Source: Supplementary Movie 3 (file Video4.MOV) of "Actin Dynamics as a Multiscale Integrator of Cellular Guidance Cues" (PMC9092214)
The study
The authors film actin in differentiated, neutrophil-like HL60 cells exposed to electric fields, on flat resin or on parallel nanoridges, to ask how cells handle several guidance cues. Surfaces are coated with fibronectin and the medium contains the chemoattractant fMLP.

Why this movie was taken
It shows a cell on a flat substrate when a field is first introduced, at time 0, rather than reversed. The cell carries YFP-tagged actin (brighter means more actin). Spinning-disk confocal, 60x objective, one image every 2 s. The display is greenish-white in the first frame and blue in the last; the meaning of these colours is not stated, but they may mark field off and on. The field is horizontal in the study; its direction here is not stated. Scale bar 10 µm.

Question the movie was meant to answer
Do the cell's shape, actin distribution or movement change when an electric field is switched on, and if so, when and how?

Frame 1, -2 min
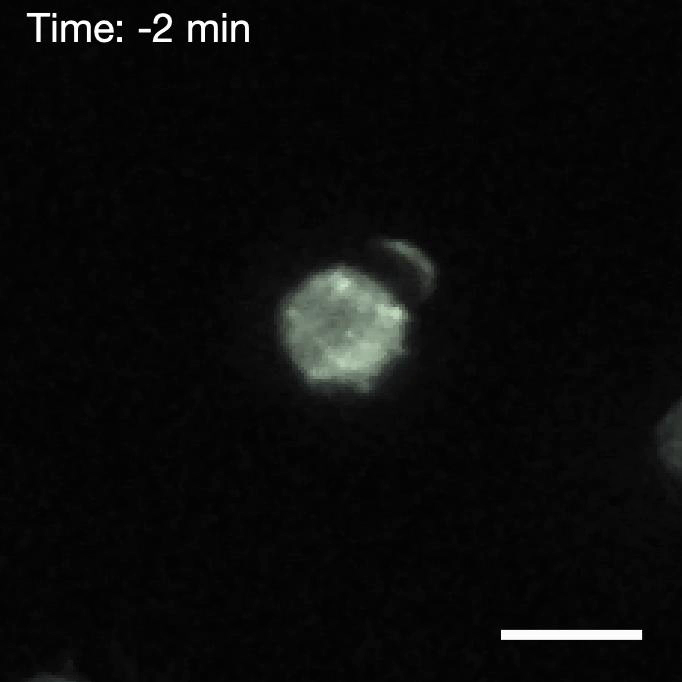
The system is a single neutrophil-like HL60 cell, which crawls by polymerising actin into a broad, short-lived front while actomyosin contracts the rear. Work in neutrophils shows that fMLP receptors act through G proteins, PI3K and Rac to drive branched actin at the front, with RhoA and myosin II favouring the back. Here fMLP bathes the cell and fibronectin offers grip on a flat surface, so neither ridges nor an intended chemical gradient gives it a direction. The field due at time 0 is the directional cue being tested, and YFP-actin will report whether the cell places its protrusions differently.

Two minutes before that, the cell is compact and roughly round, about 9 µm across, with no broad actin-rich front spread on the substrate. Actin is enriched in several patches near its edge, which suggests small, competing sites of assembly or ruffling rather than one dominant front. A thin actin arc bows out beyond one side, across an actin-poor gap. It may be the cortex of a bleb, where membrane has lifted away and actin has gathered beneath it, or the rim of a raised ruffle; a neighbouring fragment is also possible. One frame cannot show whether the cell is moving or has a hidden polarity.

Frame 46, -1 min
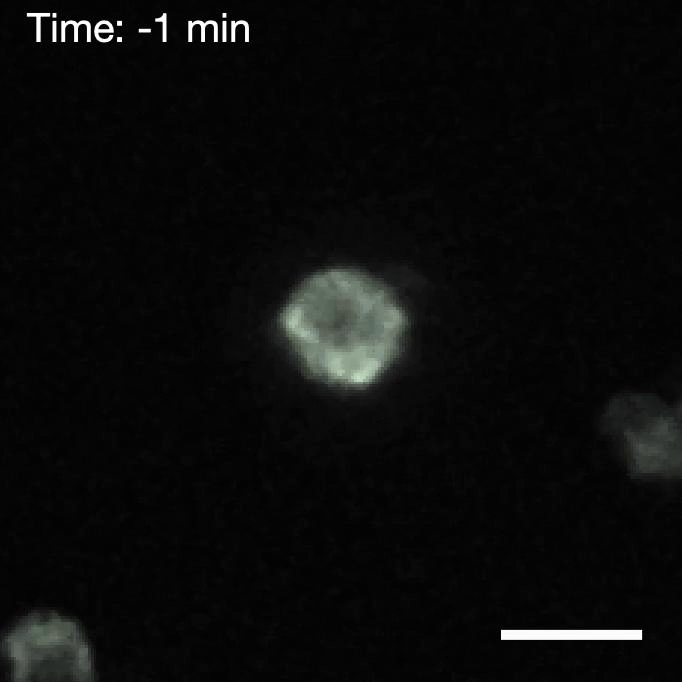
The cell keeps testing its surroundings without committing to a direction: its body stays round and almost in place while small actin structures form and collapse around it. The arc soon fades and breaks up, and fainter, thin veils reappear in the same sector, one still barely visible now. This favours a raised, wavering ruffle over a detached fragment, although a bleb or movement out of the confocal plane could contribute. Short actin-rich points also form on two opposite sides and then withdraw, as expected if local actin assembly starts but no site outcompetes the others.

Actin is now more cortical, enriched along the side away from the arc and dimmer centrally. That may be an early bias or contractile cortex, but no front advances there. Meanwhile two neighbours enter the view, one first with an actin-rich tip and then as a broader, dimmer body. Cells here can therefore move or spread before the field, so this cell's stalling is probably its own state.

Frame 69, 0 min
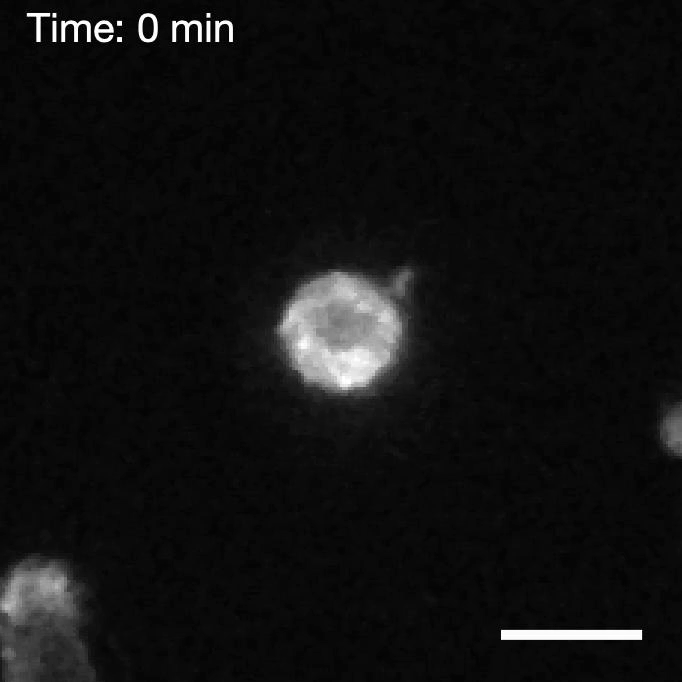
The cell enters the field still unpolarised: it keeps its round outline and its place, with actin in an uneven cortical ring around a dim centre, probably where the nucleus excludes it. The change of display partway through fits the field being switched on, which would put this frame only some 15 to 20 s into it. The cell's apparent brightening comes with that change, so it is not evidence of more actin.

The sector that ruffled earlier makes a small actin-rich projection, now seen joined to the cell body. It appeared before the switch, so it reflects the cell's own restless assembly, not a response to the field.

The neighbour next to the lower edge is a useful contrast: it is clearly polarised, with an actin-rich front ahead of a dimmer body, advancing about 4 µm at a steady pace through the switch. Its front becomes narrower and patchier afterwards, which may be ordinary front turnover. The other neighbour is leaving the view, a departure begun before the switch. No field response is visible yet.

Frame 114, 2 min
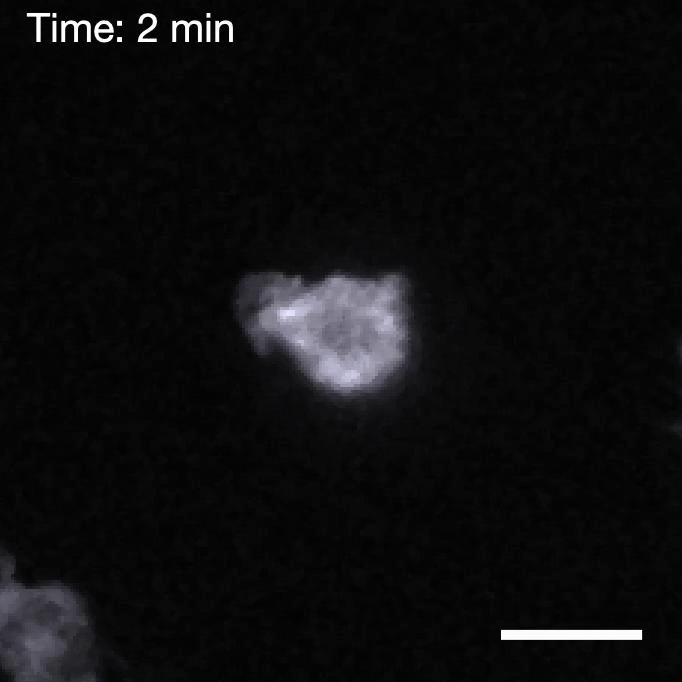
The cell breaks its stalemate. About 45 s after the nominal switch, a dim, rounded lobe swells from the side opposite its old projection, at a site that already bore a small point. Its actin-rich base beneath a fainter rim suggests a bleb or thin veil. Over the next 45 s the lobe grows steadily to about 2.5 µm beyond the old edge, rather slowly for a purely pressure-driven bleb, then stops and becomes ragged with actin, probably as assembly takes over. The old projection rounds into a bright-rimmed knob, then shortens and merges with the body, consistent with competing sites resolving. The body has not moved, so this is emerging polarity, not yet migration.

The lower neighbour advances for roughly the first minute, then loses its bright front, which had shifted toward the side the lobe points to. It may have collapsed or turned out of view. Both changes could be field responses, but spontaneous switching remains possible. The display changes again here with no accompanying change in the cell.

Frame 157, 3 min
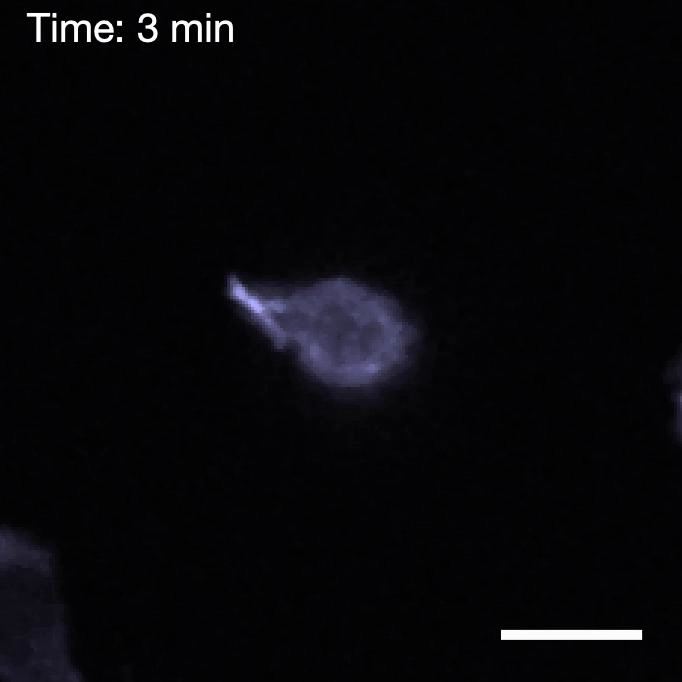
The cell loses its first lobe but rebuilds in the same sector, so it keeps a preferred site without yet holding a stable front. My earlier "breaks its stalemate" was premature. The lobe's veil thins into ragged points and largely withdraws as the body rounds up. Two thin, nearly parallel actin lines then extend there and give way to one straight blade, about 6 µm long and richer in actin than the cortex. The lines may be the edges of a folded veil closing together, or a sheet standing on edge; a filopodium-like bundle is also possible.

Reuse of the site suggests that local activity, perhaps Rac signalling, outlasts each protrusion. The field could supply that bias, but so could the cell's own memory. The body tapers toward the blade but stays put. Its overall dimming comes with the display change and is not evidence of actin loss.

The lower neighbour also rebuilds: a thin spike grows, then a broader actin-rich lobe replaces it as the cell shifts out of view. Protrusion collapse is therefore reversible here.

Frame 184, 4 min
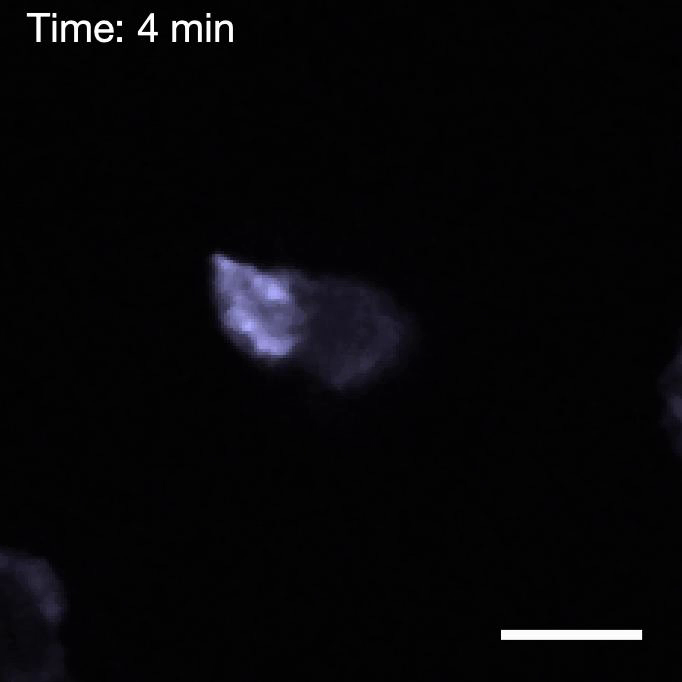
The cell now turns its preferred site into a broad, actin-rich front, its clearest polarity so far. The blade first thickens along its length, then opens within about 10 s into a wedge, and over the rest of the minute fills out into a sheet roughly 6 by 7 µm. This favours a folded or edge-on sheet over a filopodium-like bundle, perhaps settling onto the fibronectin as branched actin assembles. Shifting bright patches inside it are probably ruffles or assembly waves.

Meanwhile actin signal in the body falls by about half within some 40 s and its cortical ring fades, while the lower neighbour dims only later and less. The cell's total signal stays roughly steady as the front fills. Actin is therefore probably being redistributed to the front, as when one site outcompetes the rest, although the body may also have lifted partly out of focus.

The tip gains about 2 µm, but the rear barely moves, so protrusion is outrunning body movement. Appearing over three minutes after the nominal switch, this front fits a slow field response or spontaneous polarisation reinforced by fMLP.

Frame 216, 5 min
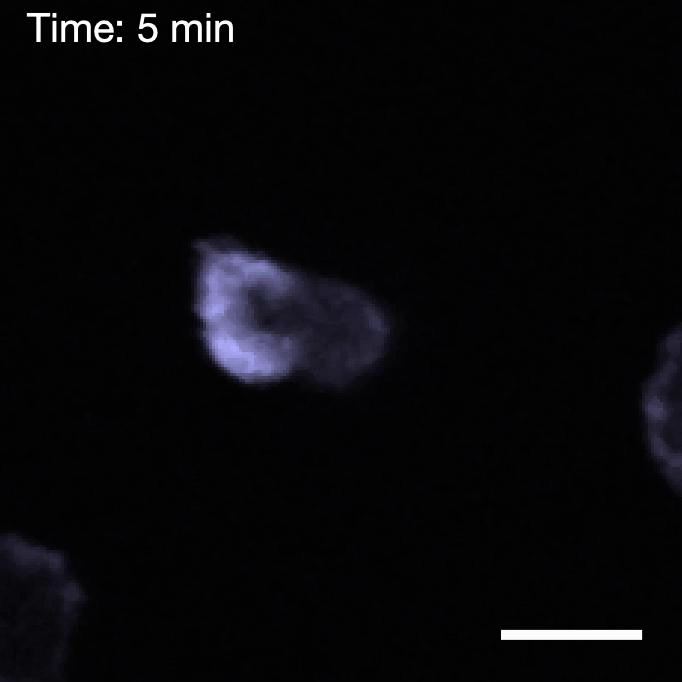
The cell now begins to migrate: its rear advances about 1.5 µm, roughly matching the leading edge, so cell length stays near 14 µm. Rear retraction has caught up with protrusion, probably through myosin II contraction and release of rear adhesions. The ragged rear smooths into a rounded cap with a faint cortical rim, consistent with tension there.

The front also widens from about 7 to 10 µm as its actin patches reorganise into a crescent. An actin-poor gap opens behind the edge and joins the dim body, probably because actin assembles outward while the older network disassembles, or because cytoplasm or organelles move in. A faint veil appears at the pointed corner, so that site is still ruffling.

A neighbour enters behind the cell with its ruffled edge moving the same way, while the lower neighbour's visible edge moves largely the opposite way. These neighbours show no shared alignment, although only parts of them are visible. The cell's own polarity is consolidating, but its link to the field remains unproven.

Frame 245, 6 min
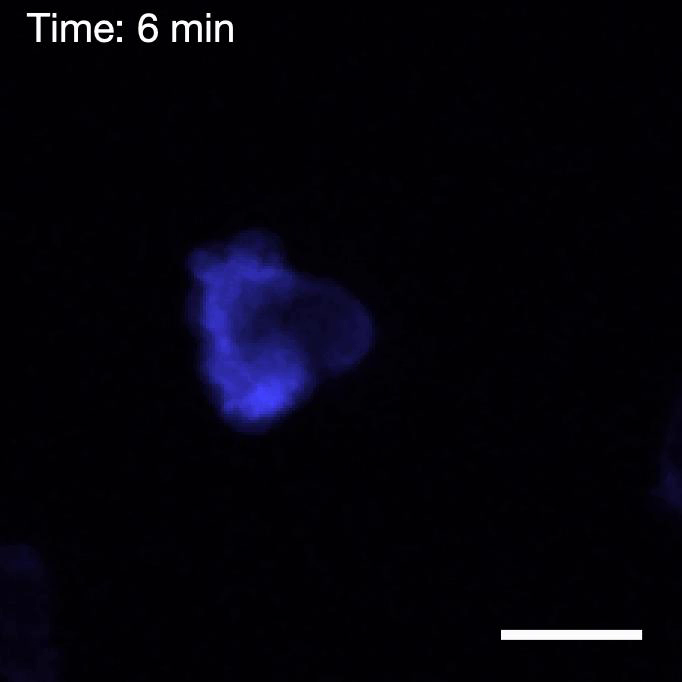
The cell stops pushing straight ahead and spreads its front sideways, an early sign that it may be turning or splitting its front. The foremost edge gains only about 0.5 µm, while the front widens from about 10 to 14 µm, mostly by steady growth of one flank, the one nearer the lower neighbour. Actin concentrates at that flank as the middle of the crescent thins, so assembly has probably shifted there. Late in the interval a dim, rounded lobe swells on the opposite flank, beside the corner that kept ruffling; it may be a bleb or a veil. Two flanks now compete, with the actin-rich one ahead.

The rear still moves in by about 1 µm and keeps its smooth cap, so contraction continues while the cell shortens slightly. The flank's growth precedes the display change, which also makes brightness incomparable.

The neighbour behind the cell soon stops entering, slides sideways and retreats, so its earlier shared direction was brief. A field effect remains unproven.

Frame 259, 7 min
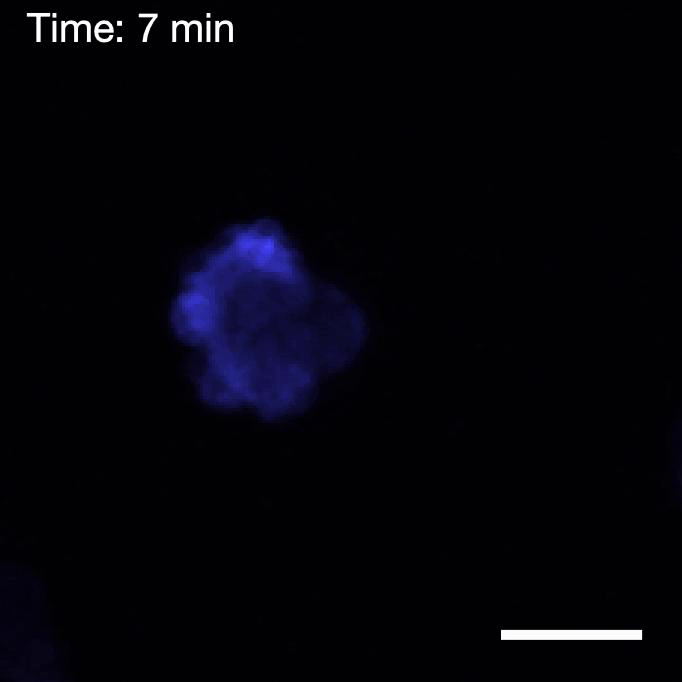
The cell reverses the contest within its front: the flank nearer the lower neighbour loses its lead, and actin becomes enriched on the opposite flank and in a knob at the middle. Within about half a minute, bright actin first spreads along the whole front, then fades from the old flank. That flank still advances slightly before pulling back by more than 1 µm into dim lobes. My earlier hint of a turn toward it was therefore premature.

The dim lobe on the opposite flank now has an actin-rich base, consistent with assembly following a bleb or veil. Branched-actin activity has probably shifted along the front as local inhibition or shared resources shut down the old site. The middle regains about 1 µm steadily, and the rear follows by roughly half that, late in the interval, so overall polarity survives this reshuffling.

The actin-poor interior widens behind a thinner, three-lobed front. A field could bias which lobe wins, but spontaneous competition explains this equally well.

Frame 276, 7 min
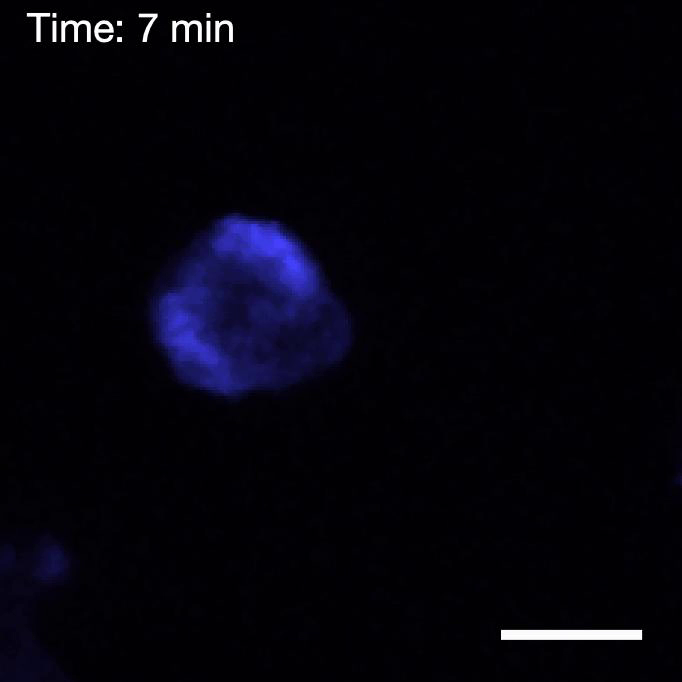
The cell merges its three-lobed front into a smoother, rounder outline, with two actin-rich bands now facing away from each other. On the flank farther from the lower neighbour, the bright patch steadily lengthens backward along the side and fills the notch ahead of the rear, so assembly there has probably spread sideways rather than forward.

The flank nearer the lower neighbour first keeps withdrawing, by about 1.5 µm in all. Its remaining corner briefly sharpens into a point and is then absorbed, while actin builds from the middle knob toward that corner. My earlier idea that this old site had shut down was too strong; the edge beside it can evidently be reactivated.

The middle advances over 1 µm and the actin-poor rear follows by nearly 1 µm, so migration continues. Two separated bands suggest that neither site dominates, and they could pull the cell toward a turn. The lower neighbour also forms a small actin-rich lobe. Nothing here distinguishes a field response from spontaneous reorganisation.

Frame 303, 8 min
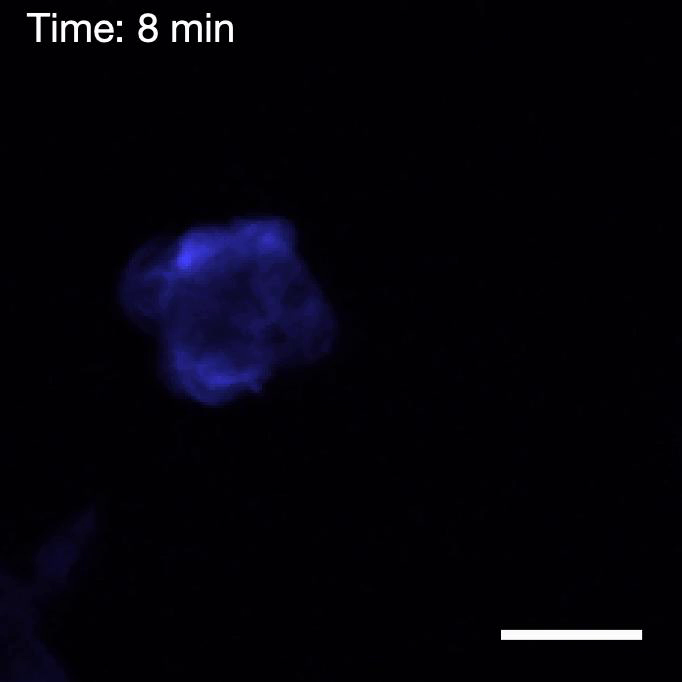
The cell breaks its briefly rounded outline into separate protrusions again, so smoothing was a transition rather than a settled front. A dim lobe swells through the actin-poor gap between the two bands and slowly reaches about 2 µm beyond the old edge, most of it in the first half minute. Starting at weak cortex suggests a pressure-driven bleb, but continued growth over most of a minute and the later faint rim and inner strands fit a thin veil or folded ruffle as well.

On the flank farther from the lower neighbour, actin shifts forward and concentrates at the lobe's neck, reversing its earlier backward spread. The other flank first retracts by about 0.7 µm, then pushes out a dim margin beyond its actin band, for a net gain of only about 0.5 µm. Assembly has probably moved to the two shoulders as the band between them fades.

The rear still advances steadily by just over 1 µm, so front-rear polarity outlasts each protrusion. The lower neighbour swaps its small lobe for a narrow point that swings toward this cell. These separate shifts still do not reveal a field response.

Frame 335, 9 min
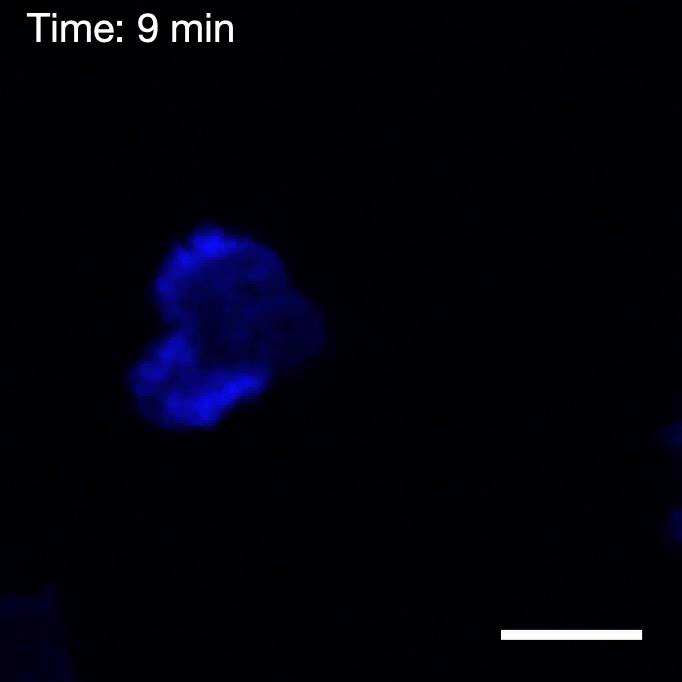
The cell splits its front in two by abandoning the middle and investing in the flanks. The dim central lobe shrinks within about 20 s to a thin, actin-rich point, which lingers and then withdraws, leaving a deep cleft. Collapse into a point favours a folding veil over a simple bleb, though a retraction remnant is possible.

The flank nearer the lower neighbour steadily gains about 2 µm forward and outward. A dim margin fills into a rounded lobe with actin on its outer side, and lately also beside the cleft. On the other flank, an actin band extends along the forward edge, then becomes concentrated toward its outer end as that corner rounds off without net advance. Branched-actin assembly probably now favours the first flank, perhaps beginning a turn.

The rear advances only about 0.7 µm, slower than before, so the competing protrusions may be pulling against each other. The lower neighbour withdraws its point, and another cell's actin-rich edge appears behind the cell. The growing flank is a candidate for a delayed field response, but ordinary front splitting fits equally well.

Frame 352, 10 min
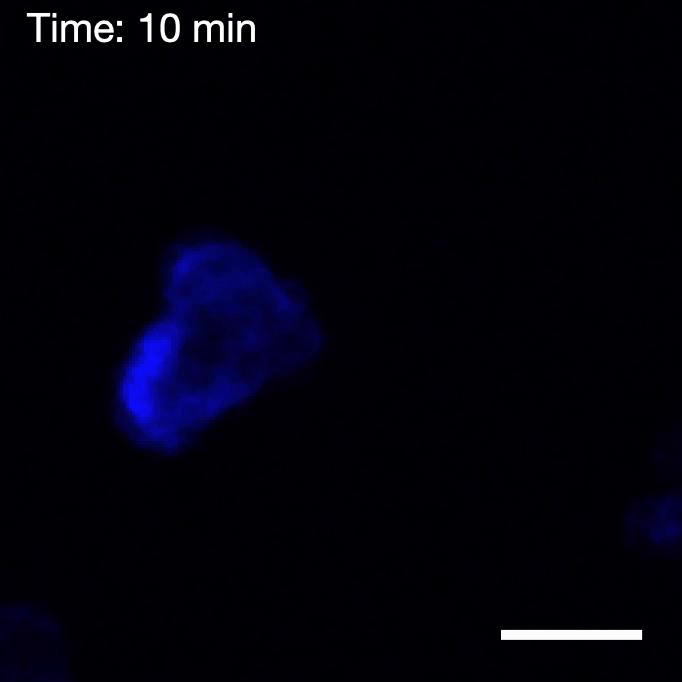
The cell resolves its split front in favour of the flank nearer the lower neighbour. Actin fades first from the opposite flank, which withdraws about 1 µm, then from the winning flank's outer side, as one continuous band builds along its forward edge and partly fills the cleft. That flank steadily gains nearly 2 µm outward but only about 1 µm forward, which strengthens the case for a turn. Rac-driven branched assembly has probably consolidated there by suppressing or outcompeting the other site.

The rear stalls and sharpens into a corner, probably held by adhesion while the cell lengthens diagonally. A faint rimmed bump appears beside it late on, perhaps a small bleb or retraction remnant.

The neighbour behind pushes an actin-rich lobe over 2 µm into view, broadly toward this cell's front side, while the lower neighbour rounds off its corner. After the nominal switch, this cell gained a lasting front that repeatedly reorganised. A delayed field response is plausible, but one cell bathed in fMLP, with no field direction marked, cannot exclude spontaneous polarisation.

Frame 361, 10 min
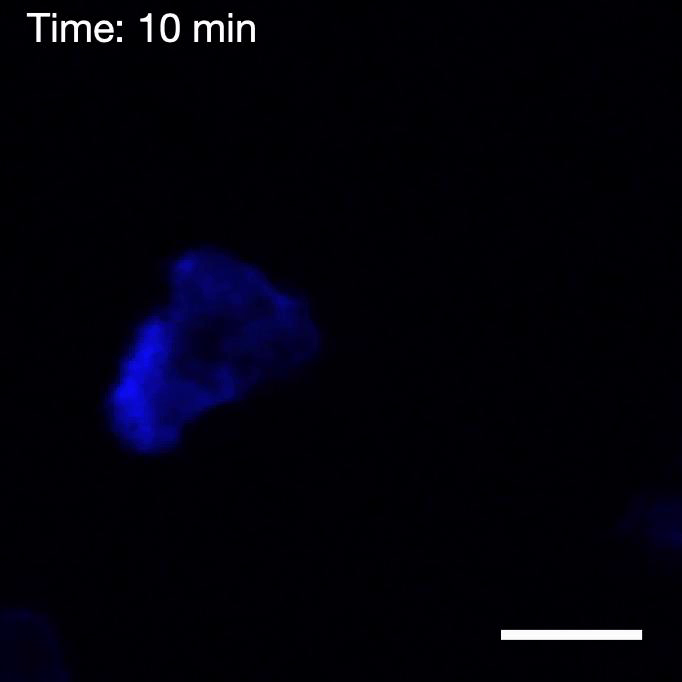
The cell keeps its newly won flank as the leading site and, over the last 20 s or so, pushes it forward instead of outward. That edge gains roughly 0.7 µm while its outer limit stays put, so the turn I favoured has at least paused. Its actin band becomes broader and patchier as the edge moves, consistent with fresh branched assembly at the margin while older network behind it is remodelled.

The losing flank steadily withdraws about 0.6 µm and retains only a small actin-rich corner. The cell margin behind the winning flank also bends inward, leaving the front more distinctly set off from the body, probably through local contraction or retraction. The rear scarcely moves, and its faint bump is largely absorbed beside a small actin-rich spot, which fits a recovering bleb better than a retraction remnant.

The neighbour behind dims and its lobe becomes less distinct, perhaps from retraction or focus. The movie ends with a polarised, still reorganising cell, without showing that the field set its direction.

